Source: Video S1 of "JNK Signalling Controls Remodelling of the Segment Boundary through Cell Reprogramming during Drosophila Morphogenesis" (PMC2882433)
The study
The authors film living Drosophila embryos during dorsal closure, when the two lateral sheets of epidermis are drawn towards the dorsal midline, and ask how cells at the leading edge and near the borders between segments behave, and what JNK signalling, Engrailed, Wingless and tissue tension do there.

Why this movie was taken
It is the basic description of dorsal closure in a wild-type embryo. Genotype: βcatenin-GFP; en-gal4, UAS-h-actin-CFP. Green is βcatenin-GFP, expressed everywhere and seen at cell outlines (the caption also says αCatenin; the on-screen label says βcatenin). Red is actin-CFP driven by en-gal4, meant to mark posterior compartments. Top panel: two-colour overview with a white box. Bottom panel: apparently the boxed region enlarged, in grey, with tracked cells painted yellow or red. By the paper's colour code, yellow cells start in anterior compartments and red cells in posterior ones; this caption does not explain the colours. Projected confocal stacks; methods give 5 min between stacks. Printed clock 0 to 170 min. No scale bar is visible.

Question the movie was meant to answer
How do the epidermis and the tracked cells change in shape and position during dorsal closure?

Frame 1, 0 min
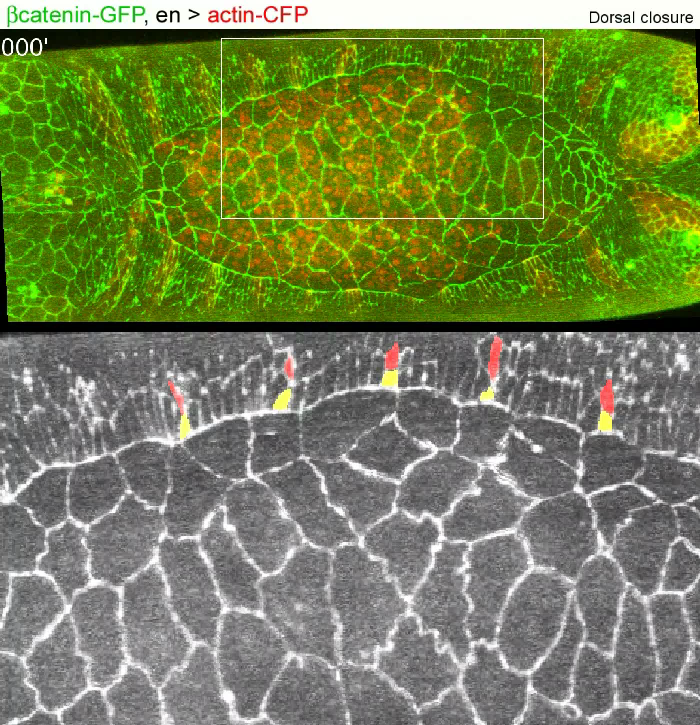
Dorsal closure is about to seal a gap in the embryo's back, where the amnioserosa, a sheet of large, thin cells, still covers an eye-shaped opening between two epidermal flanks. In other work, amnioserosa cells pulse, constrict and sink inward, pulling on the epidermis. The front-row epidermal cells assemble an actomyosin cable, and filopodia help zip the flanks together from the two corners and match the segments. JNK signalling in that front row is needed for closure.

Closure is at an early stage here. The amnioserosa is wide open, and βcatenin-GFP outlines its broad cells, some with wavy junctions that are probably under little tension along their length. The epidermal margin is a nearly continuous, gently scalloped line of adherens junctions. Many cells behind it are already narrow and stretched dorsoventrally, as expected of tissue being drawn toward the midline.

Actin-CFP stripes mark the Engrailed-expressing posterior compartments; the granular signal over the amnioserosa is probably yolk autofluorescence. Five cell pairs are tracked near segment borders: each yellow, presumably anterior, cell touches the amnioserosa, while its red, presumably posterior, partner lies further back, off the margin. The test is whether these cells keep their rows and compartments as tension reshapes the tissue.

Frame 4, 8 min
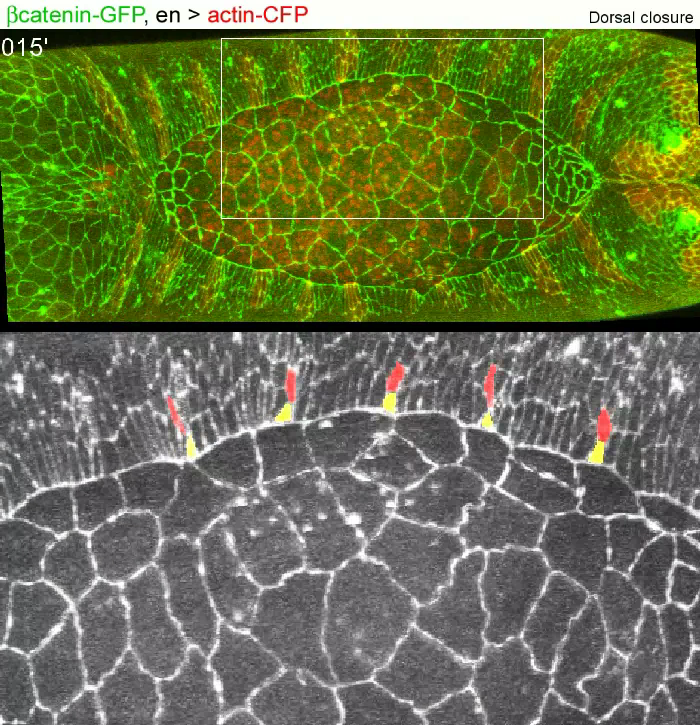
Both epidermal flanks are now advancing over the shrinking amnioserosa: by the printed clock (15 min), their margins are closer together and the two corners of the opening have drawn inward. The tracked flank moves further than the opposite one, so a slight roll of the embryo may exaggerate its advance.

The margin moves as a connected sheet, with its adherens-junction line continuous. All five yellow cells still touch the amnioserosa with their red partners behind, so no tracked cell has changed row. Some yellow cells are broader at the margin than at the back, probably reflecting local differences in pull and junctional tension.

In the amnioserosa, some wavy junctions in the centre have straightened while others nearer the corner have crumpled. Cells there are probably contracting and relaxing out of step, as in other work, where pulses last a few minutes; stacks 5 min apart cannot resolve them. Several amnioserosa cells along the margin have become shallower dorsoventrally, consistent with local contraction or with tucking under the epidermis.

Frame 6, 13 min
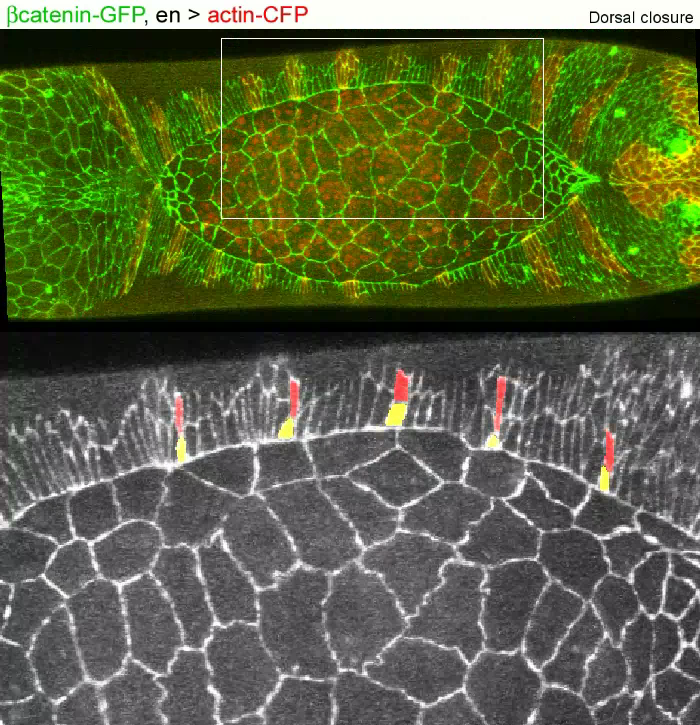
The tracked flank keeps advancing as a coherent sheet while its front edge comes under more even tension. The β-catenin margin has moved further over the amnioserosa, and the scallops between its anchor points have flattened into a smoother arc. That is what a contracting supracellular actomyosin cable would do, although actin in the front row is not labelled along the whole edge here. The opposite margin has moved less, so embryo roll may still contribute.

The tracked cells are adjusting without changing rows. The red cell nearest the head (assuming the bright pits at the far end are posterior spiracles) was slanted and now lines up dorsoventrally behind its yellow partner. The yellow cell at the other end has become narrower and longer, while the middle one has widened, so strain is uneven along the front.

Amnioserosa junctions have again changed between straight and crumpled, consistent with asynchronous contraction. The lateral epidermis has faded probably because the projected stack is shallower, not because cells were lost.

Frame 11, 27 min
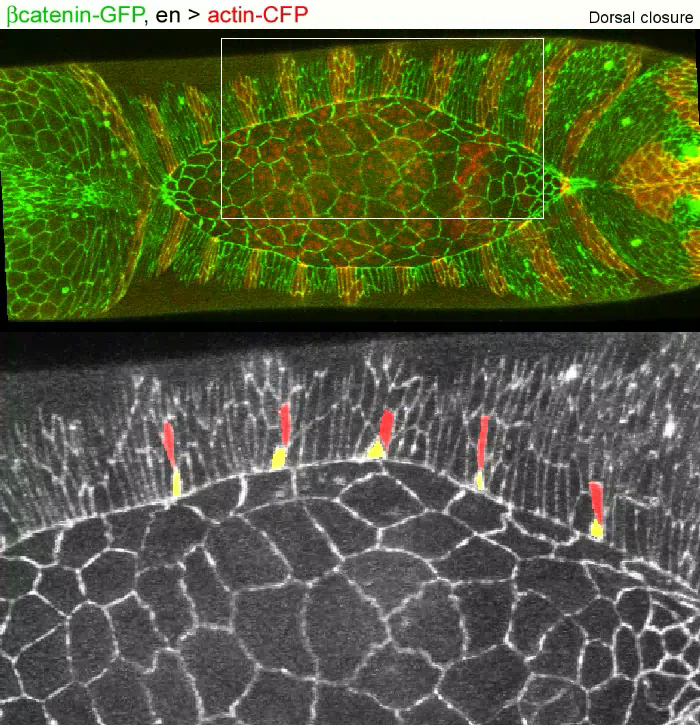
Closure now proceeds from both flanks and the posterior corner. The two epidermal margins advance by similar amounts, so embryo roll matters less here than before. At the posterior corner, Engrailed stripes from opposite flanks converge on the point where the opening has shortened. This fits zipping that matches segments, though filopodia are not resolved.

The posterior half of the tracked margin loses its last notch and pulls into an almost straight β-catenin line, as expected under tension along the edge. Amnioserosa cells beneath flatten into slivers parallel to it and stay flattened, so this is net shrinkage or tucking under the epidermis rather than a pulse.

The fourth yellow cell steadily narrows, while the last becomes squat again, so its earlier lengthening was temporary. The middle red cell now tapers toward the margin beside its yellow partner, perhaps an early wedging forward, but no red cell clearly reaches the margin. More epidermal rows have come into view dorsally, so the tissue moves as a sheet as well as changing cell shape.

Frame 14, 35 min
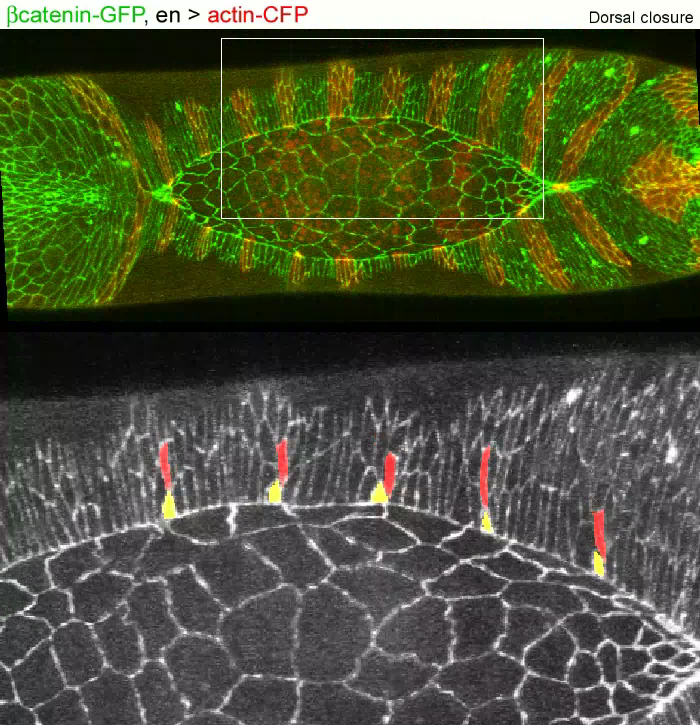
The posterior corner of the opening now closes faster than the anterior one. The small posterior amnioserosa cells are crowded into a sharper angle, and matching Engrailed stripes meet just behind them, continuing the segment-matched zipping. Both flanks advance, but the tracked one covers more ground, with its largest step last. The embryo outline shifts with it, so roll again exaggerates its speed.

The middle red cell continues wedging forward. Its front end has moved down beside its yellow partner and now lies close to the margin, which strengthens the earlier hint that a posterior cell is intercalating into the front row; contact with the amnioserosa is still not clear. The other four remain behind their partners.

Front-row shape keeps fluctuating: the first yellow cell broadens at its base, the last lengthens again, and the fourth, which had been narrow, widens at the margin. Amnioserosa cells along the posterior margin stay flattened, consistent with sustained contraction or tucking under.

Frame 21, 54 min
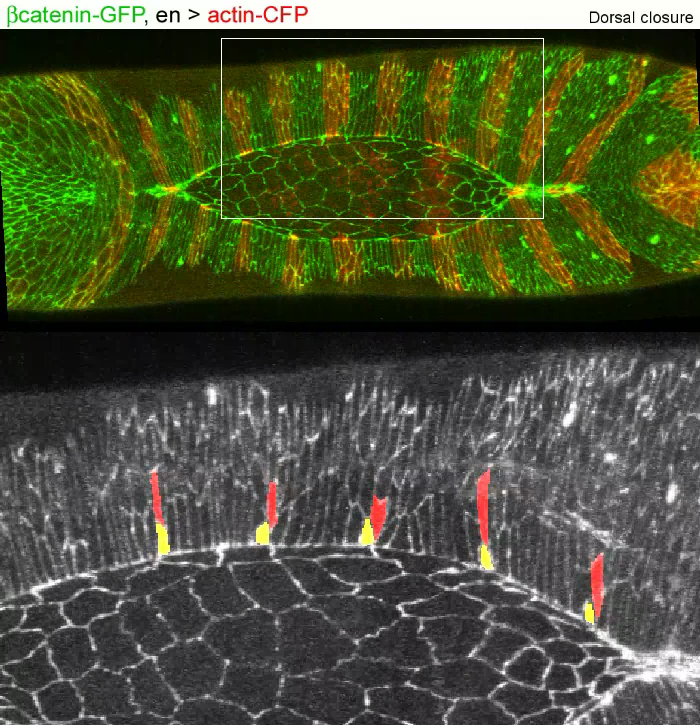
Closure speeds up at the posterior corner, and the first posterior cells reach the front row. The two flanks advance by similar amounts and narrow the opening by a little over a quarter, so roll explains little of this step. The posterior corner zips about twice as far as the anterior one, leaving a β-catenin-rich seam where matching Engrailed stripes meet. Amnioserosa cells have visibly smaller apices, so they are probably contracting, with some at the edges perhaps tucking under. Where Engrailed stripes reach the margin, actin-CFP is now about one and a half to two times brighter at the edge than just behind it, as expected if front-row cells are building up an actin band.

The fifth red cell, nearest the seam, ends behind its partner's front until about 61' on the printed clock, then extends forward and is level with it by about 65', consistent with intercalation into the front row. The narrow tip of the middle red cell reaches or almost reaches the margin at about 59' to 63', then draws back slightly while the cell shortens and broadens behind, so its contact is tentative. The fourth red cell has lengthened behind its partner, probably by stretching rather than changing row.

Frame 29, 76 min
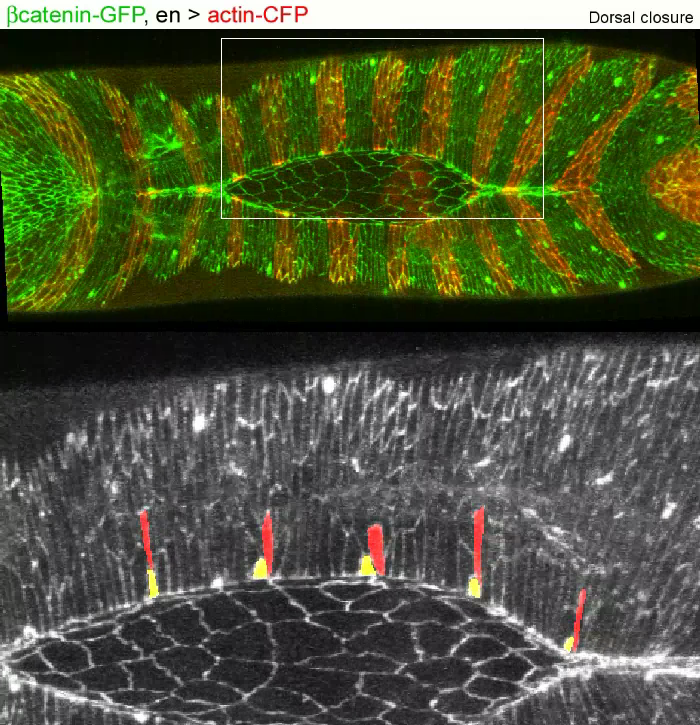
Closure now zips strongly from both ends, and a second posterior cell joins the front row while the middle one settles there. The anterior corner, which had lagged, moves inward as far as the posterior one, extending a β-catenin-rich seam where Engrailed stripes from both flanks meet. The opening loses roughly a fifth of its length and nearly a third of its width, with both flanks contributing.

The second red cell, previously behind, lengthens forward between about 69' and 75' on the printed clock until it ends level with its partner. The middle red cell, whose tip had hovered just behind the margin, slides back down to it by about 75'. The fifth keeps its place at the front but becomes thin and slanted as the seam approaches. Mixing at the margin therefore affects three of five pairs, while the first and fourth red cells stay behind, so it is not uniform. Tension along the front probably helps these cells insert.

Amnioserosa apices keep shrinking, and fewer remain exposed near the corners, probably through contraction and tucking under the seams.

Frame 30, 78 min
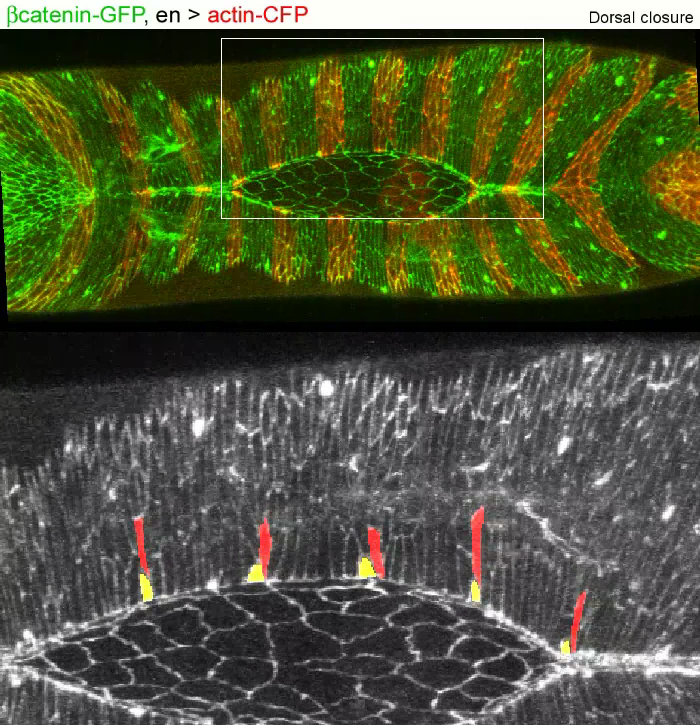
Zipping advances at both corners in this single short step, slightly more at the anterior one, while the front rows keep their new arrangement. The anterior corner has moved tailward and matching Engrailed stripes from the two flanks now meet right at it, so closure there is also joining segments in register. The flanks move much less, so shortening of the opening outpaces its narrowing for the moment.

No tracked cell changes row. The second, middle and fifth red cells still end level with their yellow partners at or near the margin, which supports a stable insertion rather than a brief stretch; the first and fourth remain behind. The first two pairs shift slightly headward, toward the approaching corner, possibly drawn by the zipping tissue, though small drift could contribute. The middle red cell slims a little, within the fluctuation seen before.

Amnioserosa apices are still crowding at the anterior corner, and cells beneath the mid-margin are flattened along it, probably contracting or tucking under.

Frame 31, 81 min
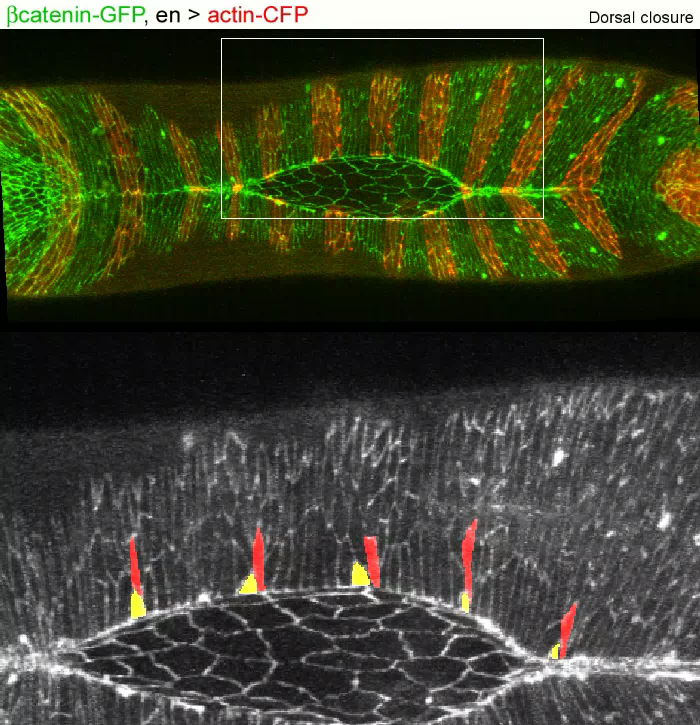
Zipping and flank advance both shrink the opening in this short step: it loses about 14% of its length and about 10% of its width. The anterior corner advances furthest, passing the Engrailed stripes that had just met there and leaving them joined in the seam. At the posterior end another pair of matching stripes joins across the midline, and the corner moves further beyond the fifth tracked pair, partly because the whole tracked flank shifts slightly headward. The inserted fifth red cell is thus carried into the seam at the front.

The second red cell broadens its front end from a taper to a blunt foot at the margin, as expected if it is consolidating its place in the front row. The middle red cell also stays there. The first and fourth remain behind their yellow partners; the first yellow cell widens at the margin while the fourth shrinks, so local strain stays uneven.

The lateral epidermis and yolk signal fade together, probably because the projected stack is shallower, not through tissue loss.

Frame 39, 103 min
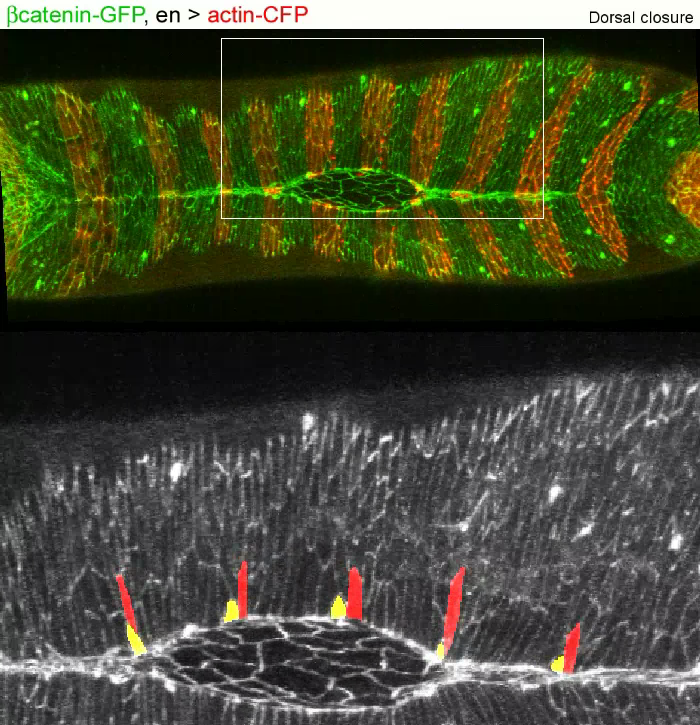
Zipping from both ends meets continued flank advance, and a fourth posterior cell now moves forward into the closing edge. The opening loses about a third of its length and slightly less of its width. Both corners contribute similarly, and matching Engrailed stripes from the two flanks join as the seams reach them.

The fourth red cell stays behind its yellow partner until about 98' to 100' on the printed clock, then slides down beside it as the posterior corner arrives, ending almost level by about 106'. Local tension or zipping itself probably helps it insert. The second and middle red cells keep their places at the margin, and the fifth keeps its place on the seam. In these pairs the yellow cell stays poor in actin-CFP and now sits between the Engrailed stripe on its head side and the labelled red cell on its tail side, so insertion is setting it into the stripe's territory. Only the first red cell remains behind; its yellow partner, overtaken by the anterior corner, has stretched and slanted.

Amnioserosa apices become smaller and flatten lengthwise, consistent with contraction and squeezing by the flanks. Actin puncta multiply on the middle and rear stripes, especially along their tail edges.

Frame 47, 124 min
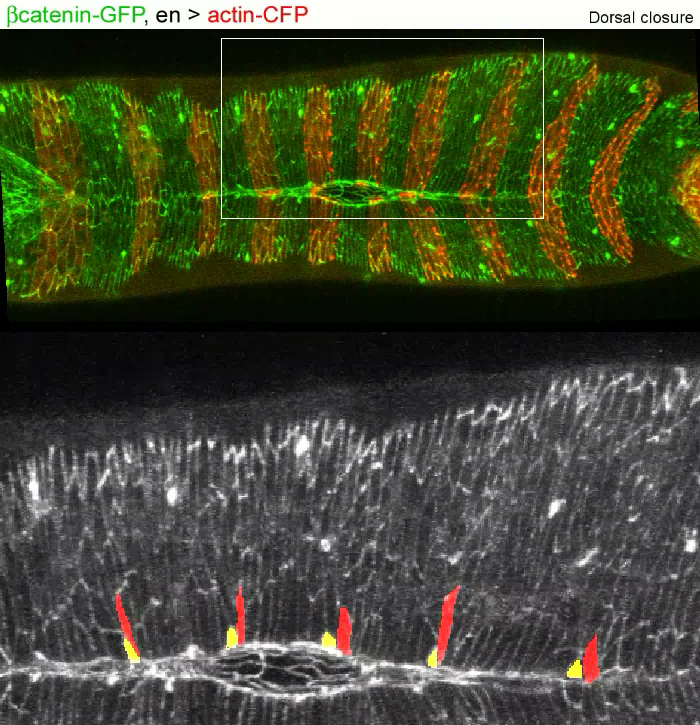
Zipping slightly outpaces the advance of the flanks. The opening loses roughly half its length and about 40% of its width, and the posterior corner advances slightly further. The tracked flank covers more ground than the opposite one, but both contribute. Behind the corners, Engrailed stripes stay joined across the β-catenin-rich seam.

The first red cell, the last that was still behind, extends alongside its yellow partner to nearly the same level at the seam between about 120' and 122' on the printed clock. As the anterior corner had already passed, contact with open amnioserosa was not needed for this late rearrangement; tension or sealing of the seam may drive it. Red cells have thus come forward in all five pairs, and the earlier insertions persist. The fifth yellow cell stands out as an actin-CFP-poor cell with the Engrailed stripe headward of it and its labelled red partner tailward, so it is now enclosed at the front of that stripe.

The remaining amnioserosa cells are compressed into narrow lengthwise apices and fewer are exposed, consistent with contraction and internalization. Engrailed stripes nearest the head shift headward while the rear ones and the fifth pair shift tailward, so the sealed epidermis probably stretches along its axis, perhaps partly through head involution.

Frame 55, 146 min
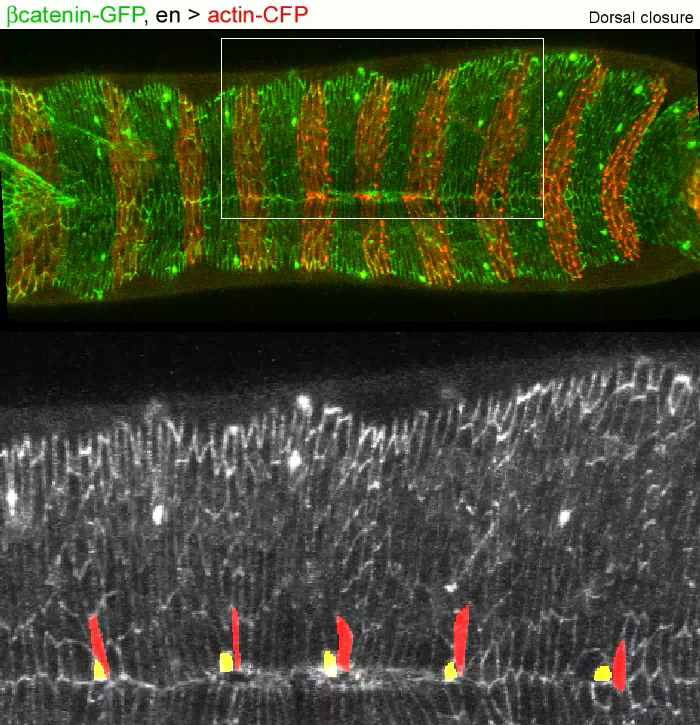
The epidermis seals the last of the opening, and the amnioserosa disappears from the surface. By the printed clock, most of this takes about 8 min (124' to 132'): the remaining eye collapses into a slit, then a small pit beside the second pair, then a continuous seam. The pit lies toward the head end of the former opening, so the posterior seam probably covered more of the final distance. The smudge of β-catenin left under the mid-seam is probably internalized amnioserosa or junctions still being remodelled, while elsewhere the thick seam resolves into a thinner, ordinary-looking cell border.

Engrailed stripes run in register across the midline, with actin-CFP at the seam peaking at about one and a half times its level in the stripes at 130' to 134'. All five red cells stay beside their yellow partners at or near the seam, so the insertions outlast closure; the first is now more firmly placed, and the middle one sits slightly back as the seam forms, then returns. The first and fifth yellow cells shorten while the middle one lengthens and then recovers, so shape still fluctuates, perhaps as edge tension is lost. The first and fifth pairs separate by about another 13%, continuing the axial stretch.

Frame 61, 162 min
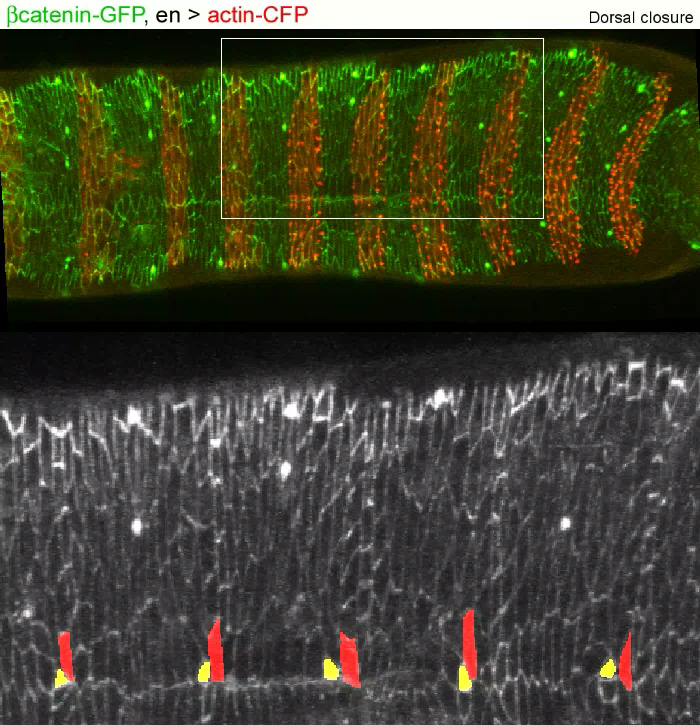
The epidermis has finished sealing and is now remodelling the seam into ordinary tissue. The dense β-catenin smudge under the mid-seam disperses, leaving thin, continuous junctions. Actin-CFP loses its bright patches where stripes met across the midline, with only a faint trace left, while the stripes stay in register. The front-row actin and extra junctions are probably being disassembled now that no free edge remains, with leftover amnioserosa sinking deeper.

The tissue keeps stretching along its axis: the first and second pairs and the front stripes move headward, the rear pairs slightly tailward, and the first-to-fifth distance grows by almost a tenth. Head involution may pull on it, though embryo movement could add to the shift.

All five red cells still reach the seam area, so the mixing persists. They have not settled in shape: the first shortens and the second broadens at its base. Most epidermal cells remain elongated dorsoventrally, so sealing does not quickly relax them. Actin puncta become more numerous on the middle and rear stripes, with fewer on the front ones, perhaps as hair-forming foci mature.

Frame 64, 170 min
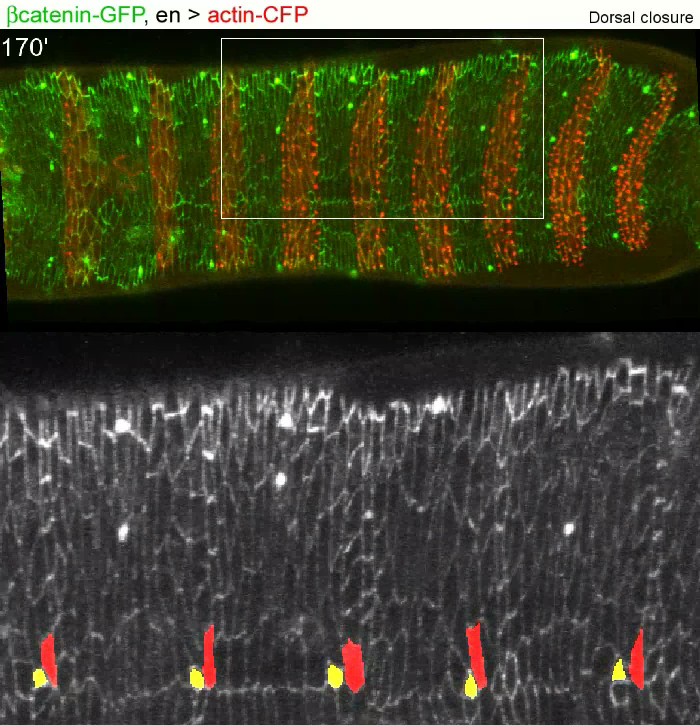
The sealed epidermis keeps lengthening along the body axis while the seam matures. The first two pairs and the front Engrailed stripes move headward, the fourth and fifth pairs and the rear stripes tailward, and the middle pair barely moves. The first-to-fifth distance grows steadily by about 6%. Movement away from a near-stationary middle means real stretch rather than whole-embryo drift, probably with head involution pulling at the front, as it is known to put the anterior of the embryo under tension at this stage (PMC5344535).

The mid-seam thins to an ordinary-looking β-catenin border, and the last trace of actin-CFP enrichment where stripes cross it fades into the stripes. Leftover edge actin and junctions are probably still being dismantled. Actin puncta stay plentiful on the middle and rear stripes and sparse on the front ones, without clearly increasing any further.

All five red cells remain beside their yellow partners at or near the seam. Cell shapes still fluctuate: the second red cell narrows and the fourth shortens and tilts. The mixing of posterior cells into the front row thus lasts to the end of the movie, though its cause is not tested here.

